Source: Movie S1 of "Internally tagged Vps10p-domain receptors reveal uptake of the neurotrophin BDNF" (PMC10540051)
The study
The authors build versions of all Vps10p-domain sorting receptors (Sortilin, SorLA, SorCS1-3) with a fluorescent tag inside the luminal/extracellular part, rather than at either end, and test in cultured cells whether the tagged receptors still behave like the untagged ones.

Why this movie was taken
It is one of a set pairing each tagged receptor with the same endosome marker in live cells. A COS7 cell is transfected with Sortilin-tdTomato (magenta) and GFP-Rab5 (green; Rab5 marks early endosomes). Live confocal imaging at 37 °C. After a title card there are four panels: GFP-Rab5 alone in grey (top left), Sortilin-tdTomato alone in grey (top right), merge with a boxed area (bottom left), and an enlargement that appears to be of that box (bottom right). Overlap of the two colours appears white. Scale bar 10 µm (in the merge). The caption gives 2.2 frames per second recorded, 2 shown; the card says 1 movie s = 1.1 s, which does not quite agree. No running clock is visible in the frames seen.

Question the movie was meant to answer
Where are the Sortilin and Rab5 signals in the living cell, how do they move, and what is their relation to each other over time?

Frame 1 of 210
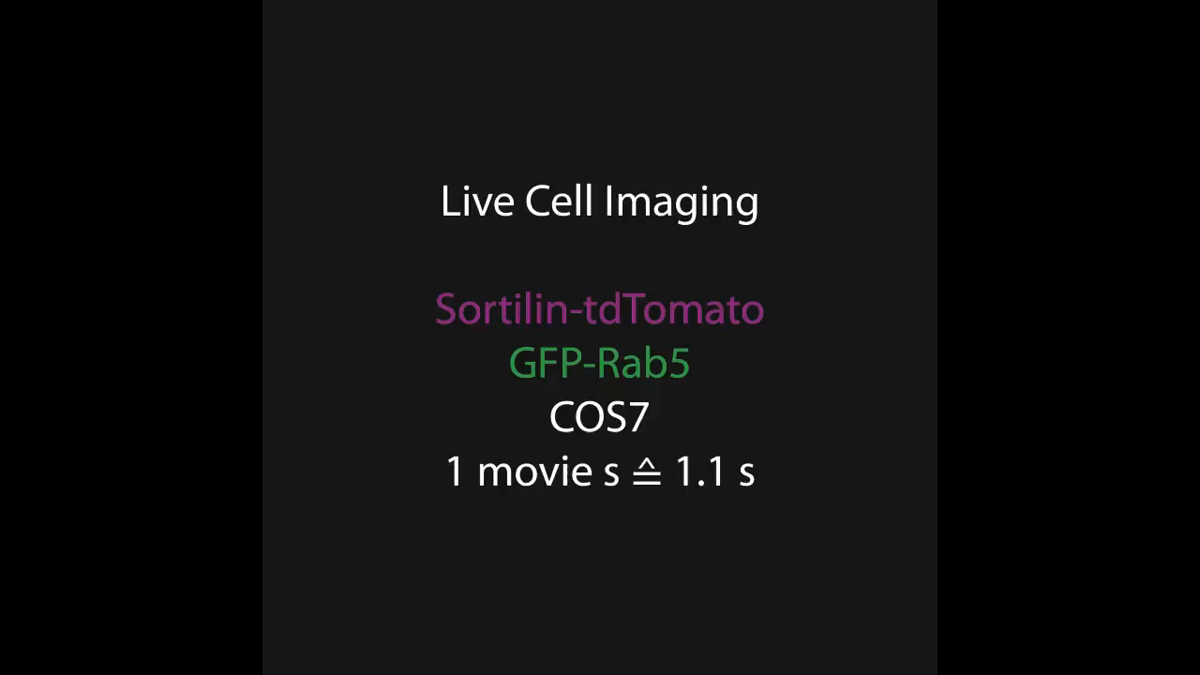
The system is the sorting traffic of a COS7 cell, a flat fibroblast-like kidney cell whose thin periphery makes single endosomes easy to follow. Sortilin is a single-pass membrane receptor. Other work shows that its luminal Vps10p domain binds cargo, while its short cytosolic tail recruits adaptors such as AP-1, GGAs and retromer. These carry it from the trans-Golgi network to endosomes and back, and a smaller pool reaches the plasma membrane and is internalised through clathrin and AP-2. Rab5 is a small GTPase that, when GTP-bound, sits on the cytosolic face of early endosomes and recruits effectors for fusion, tethering and motor-driven movement; its GDP-bound form is extracted into the cytosol.

The two markers therefore report different things: tdTomato follows the receptor itself, from within the lumen, and GFP reports the identity of the membrane around it. Placing the tag there leaves the tail free for adaptors, but it could still disturb folding or cargo binding. The movie asks whether Sortilin enters Rab5 endosomes and travels with them; lasting joint movement would be stronger evidence than overlap in one image. Overexpressed Rab5 can itself enlarge endosomes.

Only the title card is shown so far, so the cell's state cannot yet be judged.

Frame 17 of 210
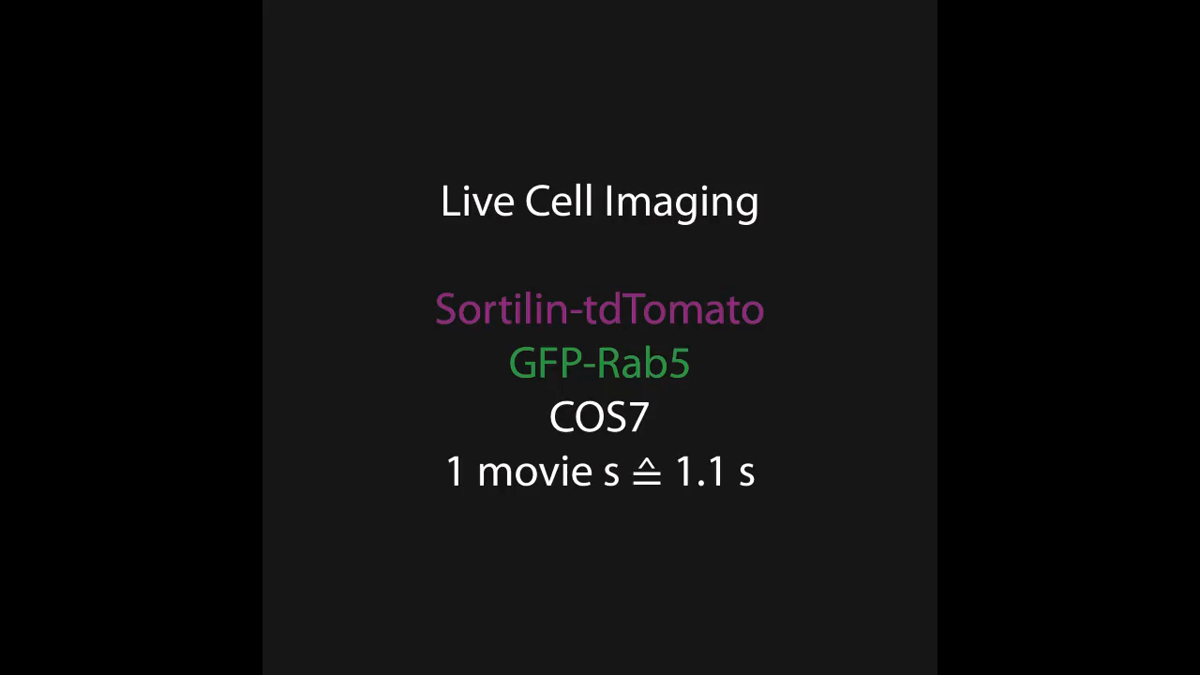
The cell has not yet come into view: the title card is unchanged through frame 17, so neither Sortilin nor Rab5 behaviour can be read, and this stretch says nothing about endosome traffic.

The card's near-real-time playback does matter for what the cell can reveal next. In HeLa and RPE cells, Rab5 endosomes mostly make short movements; the longest runs average 1 to 2 µm/s but contain bursts of up to about 8 µm/s (PMC3167862). Sampling about twice a second should therefore follow slow and moderate carriers, while the fastest could jump 3 to 4 µm between images and be confused with a neighbour. Rab5 leaves maturing endosomes over minutes, with a half-time of about 7 minutes on enlarged endosomes in MDCK cells (PMC8106955), so a recording this short is better suited to showing shared movement and contacts than maturation. If the two channels were captured one after the other, a fast carrier holding both proteins could appear slightly split.

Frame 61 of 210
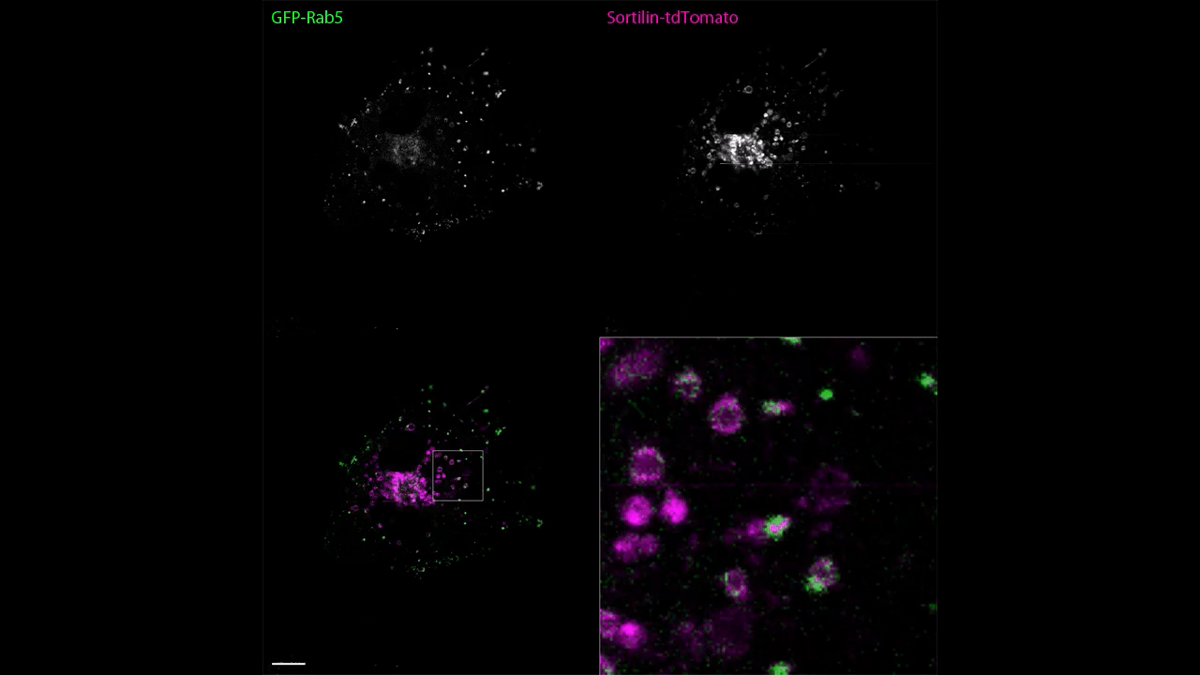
The cell now comes into view, and it keeps Sortilin and Rab5 on partly separate, partly shared compartments. Sortilin is concentrated in a dense cluster between two dark areas, at least one probably a nucleus, as expected for trans-Golgi and pericentriolar endosomes, though no Golgi marker confirms this. A weaker, diffuse Rab5 signal lies over the same cluster. Elsewhere Rab5 marks small endosomes out to the cell margin. Those in the zone beside the cluster often carry Sortilin, whereas most along the margin carry little.

Near the cluster, Sortilin outlines round vesicles about 1.2 to 1.7 µm across, which places it in their limiting membrane. The bright rings also have a weak Rab5 rim that coincides with the Sortilin rim, and one smaller vesicle bears a Rab5 patch. Brighter, filled Sortilin vesicles and one dim ring about 2 µm wide have almost no Rab5 and may be later endosomes or Golgi-derived carriers. The filled look could mean receptor or cleaved tag inside, or a cut near the surface. One Rab5 endosome has a Sortilin-rich extension, possibly a sorting tubule or an adjoining carrier. Overexpression may enlarge these vesicles, and this single view cannot yet show joint movement.

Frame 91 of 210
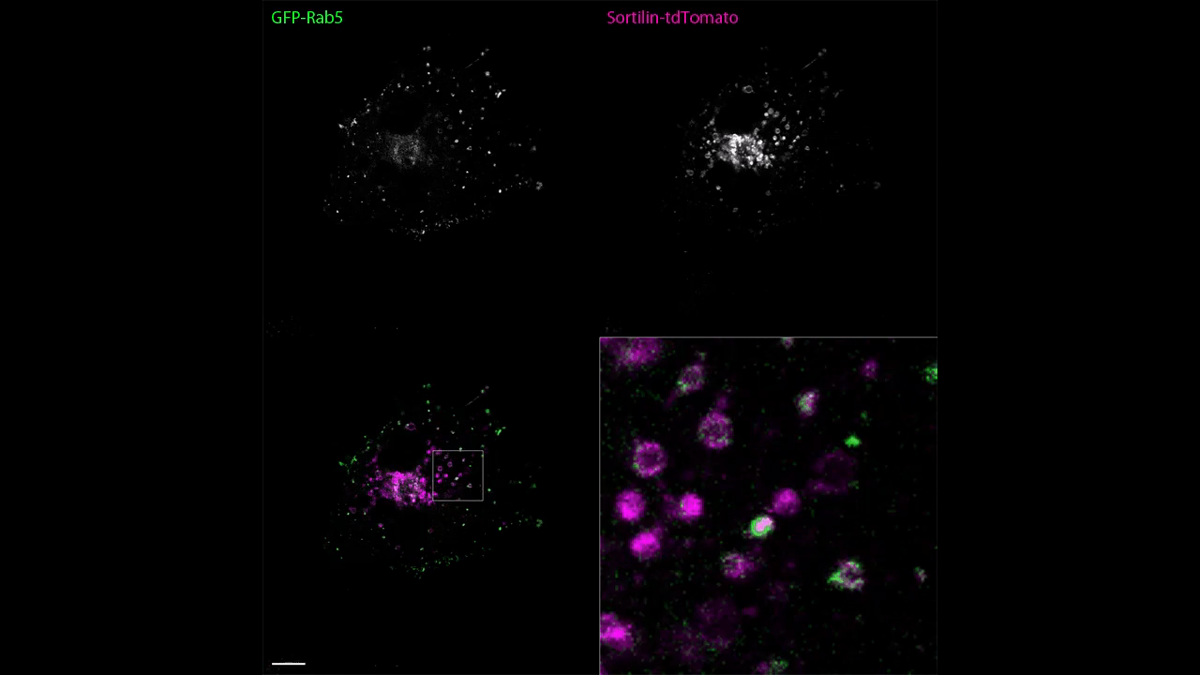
Sortilin and Rab5 stay together on several endosomes while these move, so part of their overlap is a shared organelle rather than chance crossing. By the stated recording rate only about 0.9 s has passed. A small mixed endosome runs about 1.4 µm outward with both signals attached, and the larger one with a Rab5 patch moves about a micrometre the same way while the patch rearranges around its rim. The big Sortilin rings shift by less than a micrometre; over so short a time, tethering and a pause between motor-driven runs cannot be told apart.

The compact Rab5 endosome, now with Sortilin as a core inside a Rab5 shell, starts toward the perinuclear cluster, covering about 0.9 µm in half a second. A Sortilin vesicle on its outer side moves about 0.7 µm in the same direction at the same time, perhaps along the same microtubule. The endosome's earlier Sortilin extension is gone, whether drawn in, detached or a neighbour that slid past. Two Sortilin vesicles bear short, Rab5-poor protrusions, possible sorting tubules, although no scission is seen. Two Sortilin bodies near the perinuclear cluster now appear as one, through fusion or overlap in depth.

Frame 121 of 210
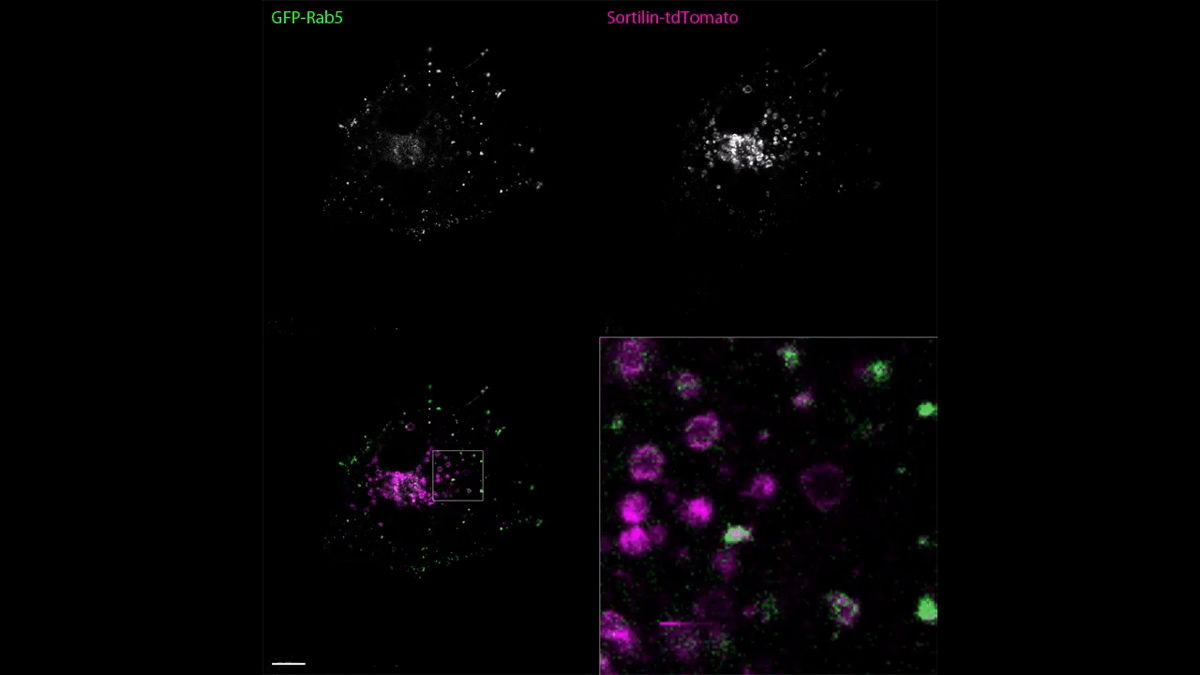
The compact mixed endosome keeps running toward the perinuclear cluster with Sortilin and Rab5 together, which strengthens the case that the receptor resides in this Rab5 organelle. It covers another 1.2 µm in about 0.9 s, lengthening and turning with its Sortilin core still within Rab5, as expected under motor pull. The inward direction fits dynein, which drives most long inward Rab5 runs in other cells (PMC3167862). The neighbouring Sortilin vesicle pauses, then follows by over a micrometre. An endosome resembling the larger mixed one lies over 2 µm inward in the intermediate image and back outward now, with its Rab5 more evenly round the rim. Such jumps are possible for fast bursts, but they make its identity uncertain.

The two Sortilin bodies near the perinuclear cluster that had appeared as one are separate again, so they had probably overlapped or touched rather than fused. The brighter of them now presses against another bright vesicle. Both protrusions on the Sortilin vesicles have gone. A faint Sortilin spot lies over 2 µm from one of them and was already there in the previous image, so it gives no good evidence of pinching off. The dim 2 µm Sortilin ring stays nearly Rab5-free despite a brief Rab5 punctum at its edge, so contact did not visibly convert it. Rab5-rich endosomes come and go more readily than the large Sortilin vesicles.

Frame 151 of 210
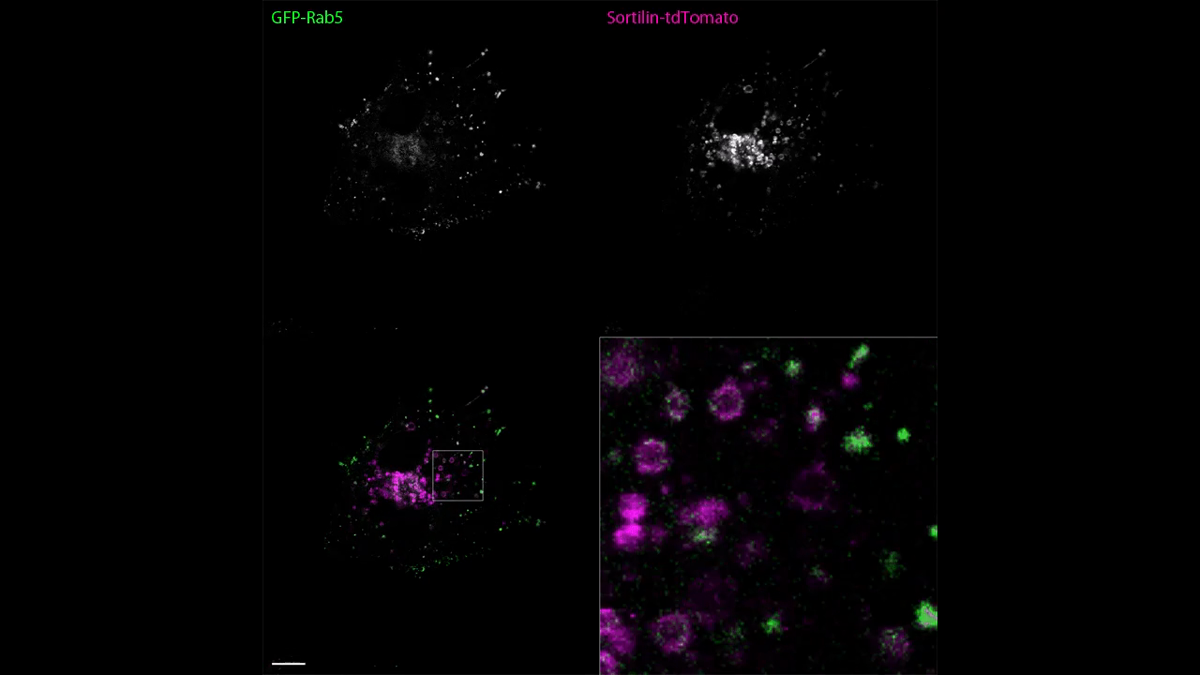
The compact Rab5 endosome and its neighbouring Sortilin vesicle finish their inward run and meet a nearly stationary Sortilin vesicle, so traffic toward the perinuclear cluster brings these sorting organelles into contact. The endosome travels another 1.5 µm, making about 3.5 µm in a little over two seconds (roughly 1.5 µm/s) with both markers aboard throughout. The moving Sortilin vesicle covers over a micrometre in half a second, then appears with the stationary one as a single elongated body, fused or simply pressed together. The endosome ends beneath it while losing both signals, so it has probably moved partly out of focus rather than just released Rab5.

Elsewhere, a Sortilin spot stays near its old position after the Rab5 endosome beside it leaves. Where that endosome went cannot be followed, but the pair was probably neighbouring carriers, so not all overlap means a shared membrane. What may be the larger mixed endosome appears about 3 µm farther out with both markers dimmer, although a single-step jump leaves its identity open.

A Sortilin ring moves outward by almost 2 µm in two steps, carrying its weak Rab5 rim along, so these vesicles are not confined to jostling. The dim Rab5-poor ring becomes angular with a Sortilin-rich corner, perhaps pulled by motors.

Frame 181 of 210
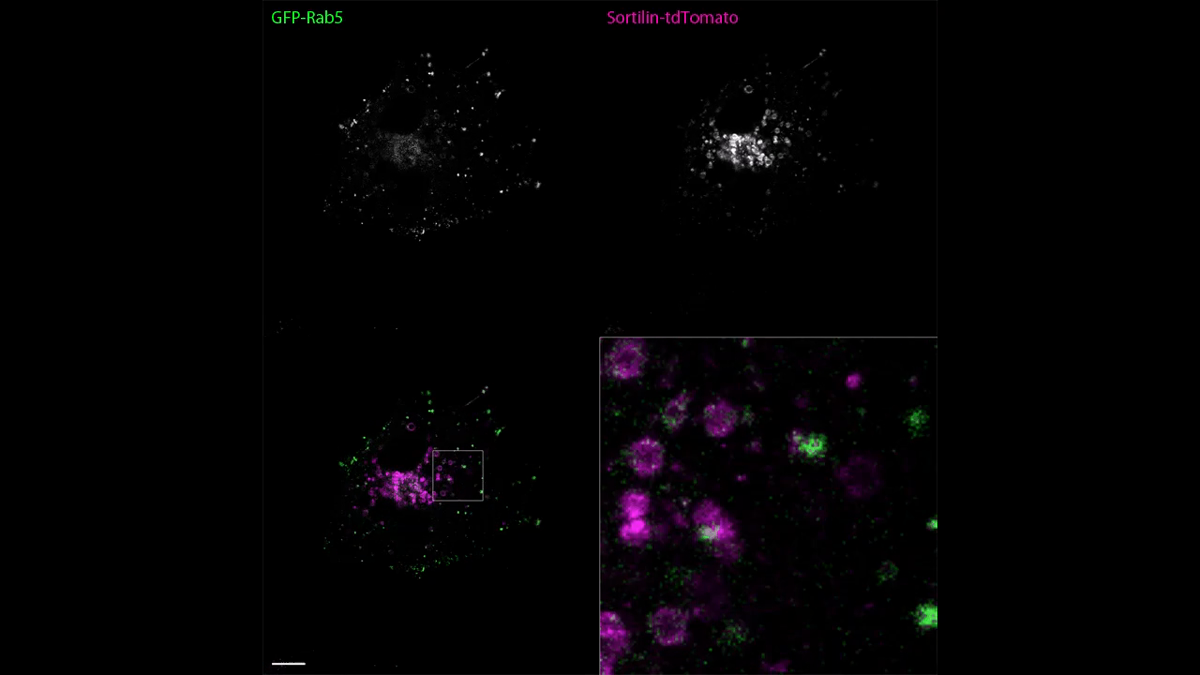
The cell's Rab5 endosomes and Sortilin vesicles meet, pair up and separate while largely keeping their own identities. A Rab5-rich endosome comes about 1.5 µm toward a small mixed carrier, then the two shift together by about 1.4 µm toward the perinuclear cluster. Sortilin remains on one side and Rab5 dominates the other, so they look tethered, perhaps before fusion, but not mixed. Elsewhere a Rab5 endosome leaves the neighbourhood of a Sortilin spot that stays put, so such encounters are often temporary.

The compact Rab5 endosome stops its inward run, slips back outward by under a micrometre, brightens again and nests against the elongated Sortilin body as that body swings around it. Its earlier dimming was therefore probably a focus shift, not Rab5 release. A dim neighbouring vesicle probably joins this group as its outer lobe, though fusion is unresolved.

The Sortilin ring that had been moving outward turns back by almost a micrometre with its weak Rab5 rim intact, the kind of reversal expected of an organelle that can engage opposing motors. The angular Rab5-poor ring rounds up while moving about 2 µm outward, nearly all of it within half a second. That speed favours motor transport over passive drift. Its corner probably relaxed after a pull; no carrier is seen pinching off.

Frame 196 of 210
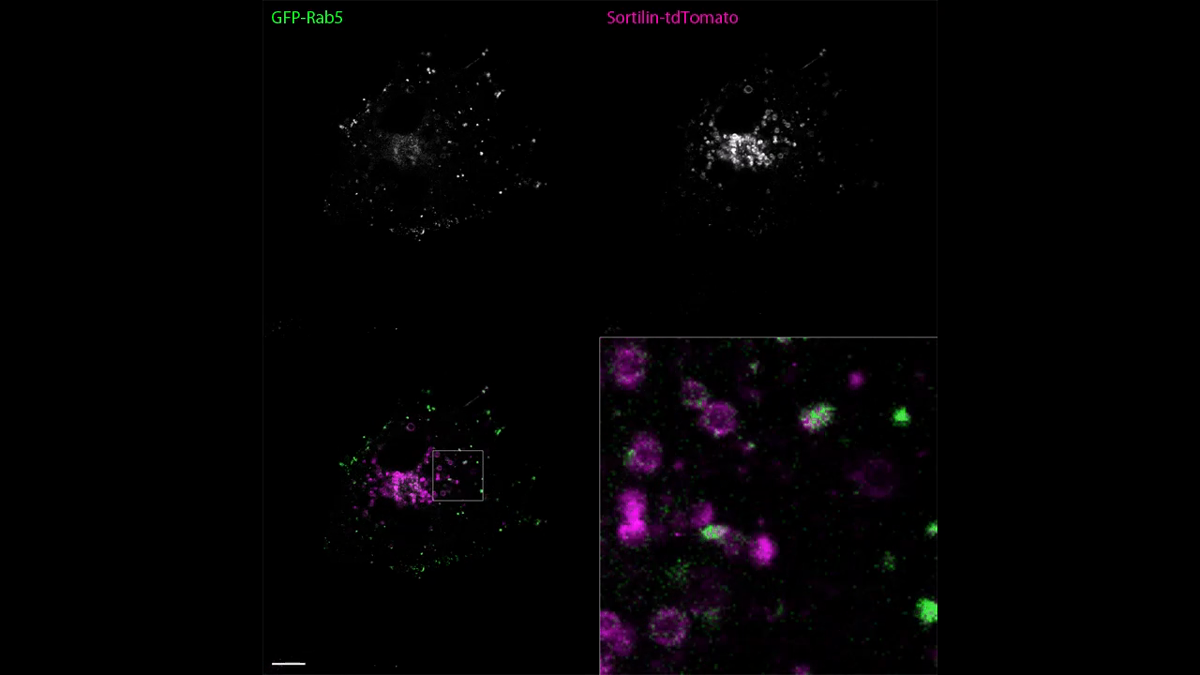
The elongated Sortilin body appears to come apart, so the earlier convergence was probably docking rather than lasting fusion, although fission after fusion remains possible. A bright Sortilin vesicle now lies about 2 µm farther out. If it is the body's former bright lobe it moved at over 4 µm/s, within the fastest endosome bursts known from other cells (PMC3167862). The group also gains Sortilin signal overall, so this vesicle may instead have risen into focus. Another stays behind, and the compact Rab5 endosome stretches between that one and a dim vesicle, keeping both markers. Motors pulling members of a tethered cluster apart could produce this chain.

The Sortilin and Rab5 sides of the docked pair now partly intermingle within one oval profile as it shifts over a micrometre. This fits fusion, a known outcome of Rab5-driven tethering, but rotation or overlap in depth could look the same. A small mixed endosome also moves about a micrometre to abut a large Sortilin vesicle, with both outlines still distinct. Two bright Sortilin vesicles near the perinuclear cluster stay pressed together with little gap left between them, as they have been for several images, again without proof of fusion. The dim Sortilin ring moves slightly farther outward and remains Rab5-poor.

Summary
Sortilin cycles between the trans-Golgi network, endosomes and plasma membrane, while Rab5 marks early endosomes and drives their tethering and fusion in other work. The cell is recorded as ten images, frames 61 to 196, each held for 15 frames. At the stated recording rate that is about 4 s (about 5 s by the card), so neighbouring images are roughly half a second apart. Sortilin is concentrated in a perinuclear cluster and outlines vesicles about 1.2 to 1.7 µm wide around it, several with a weak Rab5 rim. Rab5 marks small endosomes out to the margin and, weakly, the perinuclear cluster.

From frame 76 to 151 a compact endosome carrying both markers runs about 3.5 µm toward the perinuclear cluster at roughly 1.5 µm/s, with a Sortilin vesicle travelling alongside for much of the way. By 151 that vesicle has met another to form an elongated body, beside which the endosome stops. By 181 a Rab5 endosome has docked on a mixed carrier; by 196 their signals partly intermingle, while the elongated body seems to come apart. The overall distribution stays stable. Endosomes in the mid zone rearrange within a second, whereas the clusters along one edge and the perinuclear cluster hardly change.

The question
The movie answers the question partly. Outside the perinuclear cluster, roughly half of the Rab5 puncta carry detectable Sortilin (about 40 to 70% at moderate detection thresholds), against about 5% expected by local chance. The share is higher in the mid zone than along the lower margin. By the same measure, overlap is higher for SorLA and lower for SorCS1b in their companion movies, although display scaling differs between movies. The best evidence for shared membrane is the compact endosome's run with both markers and a Sortilin ring that keeps its weak Rab5 rim in all ten images while moving out and back. Other overlaps are temporary neighbours (121 to 151, 151 to 181). Fast carriers can jump 2 to 3 µm between images, so some identities are uncertain. Transfer, fusion and maturation stay unresolved in a few seconds of a single optical plane, and one cell without an untagged control cannot show whether the tagged receptor behaves normally.

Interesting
First, a Sortilin ring about 2 µm wide stays nearly Rab5-free, unlike the brighter rings, while it becomes angular (151), rounds up and jumps almost 2 µm outward in one half-second step (by 166). It may be a late endosome under motor pull; its low Rab5 is clear, its identity a guess. Rab7 or LAMP1 labelling and brief nocodazole treatment would test this.

Second, the docked pair goes from side-by-side signals (181) to partly intermingled ones (196). This could be fusion of a Sortilin carrier with an early endosome, but confidence is low because rotation or depth overlap fits too. Fast volumetric imaging with a content-mixing assay, with and without dominant-negative Rab5, would distinguish them.

Third, a thin straight line about 5 µm long runs outward from the cell edge in all ten images, with Sortilin and weaker Rab5 along it and two nearly stationary bodies carrying both markers at its outer end. Its position beyond the visible cytoplasm suggests a retraction fibre or filopodium rather than a sorting tubule. Its lasting 4 s is weak evidence, so I am only moderately sure. End swellings are known on retraction fibres, where they can become migrasomes (PMC9950420), but nothing here identifies them as such. A membrane dye, surface-only antibody labelling of the tag and minutes of imaging would test it.

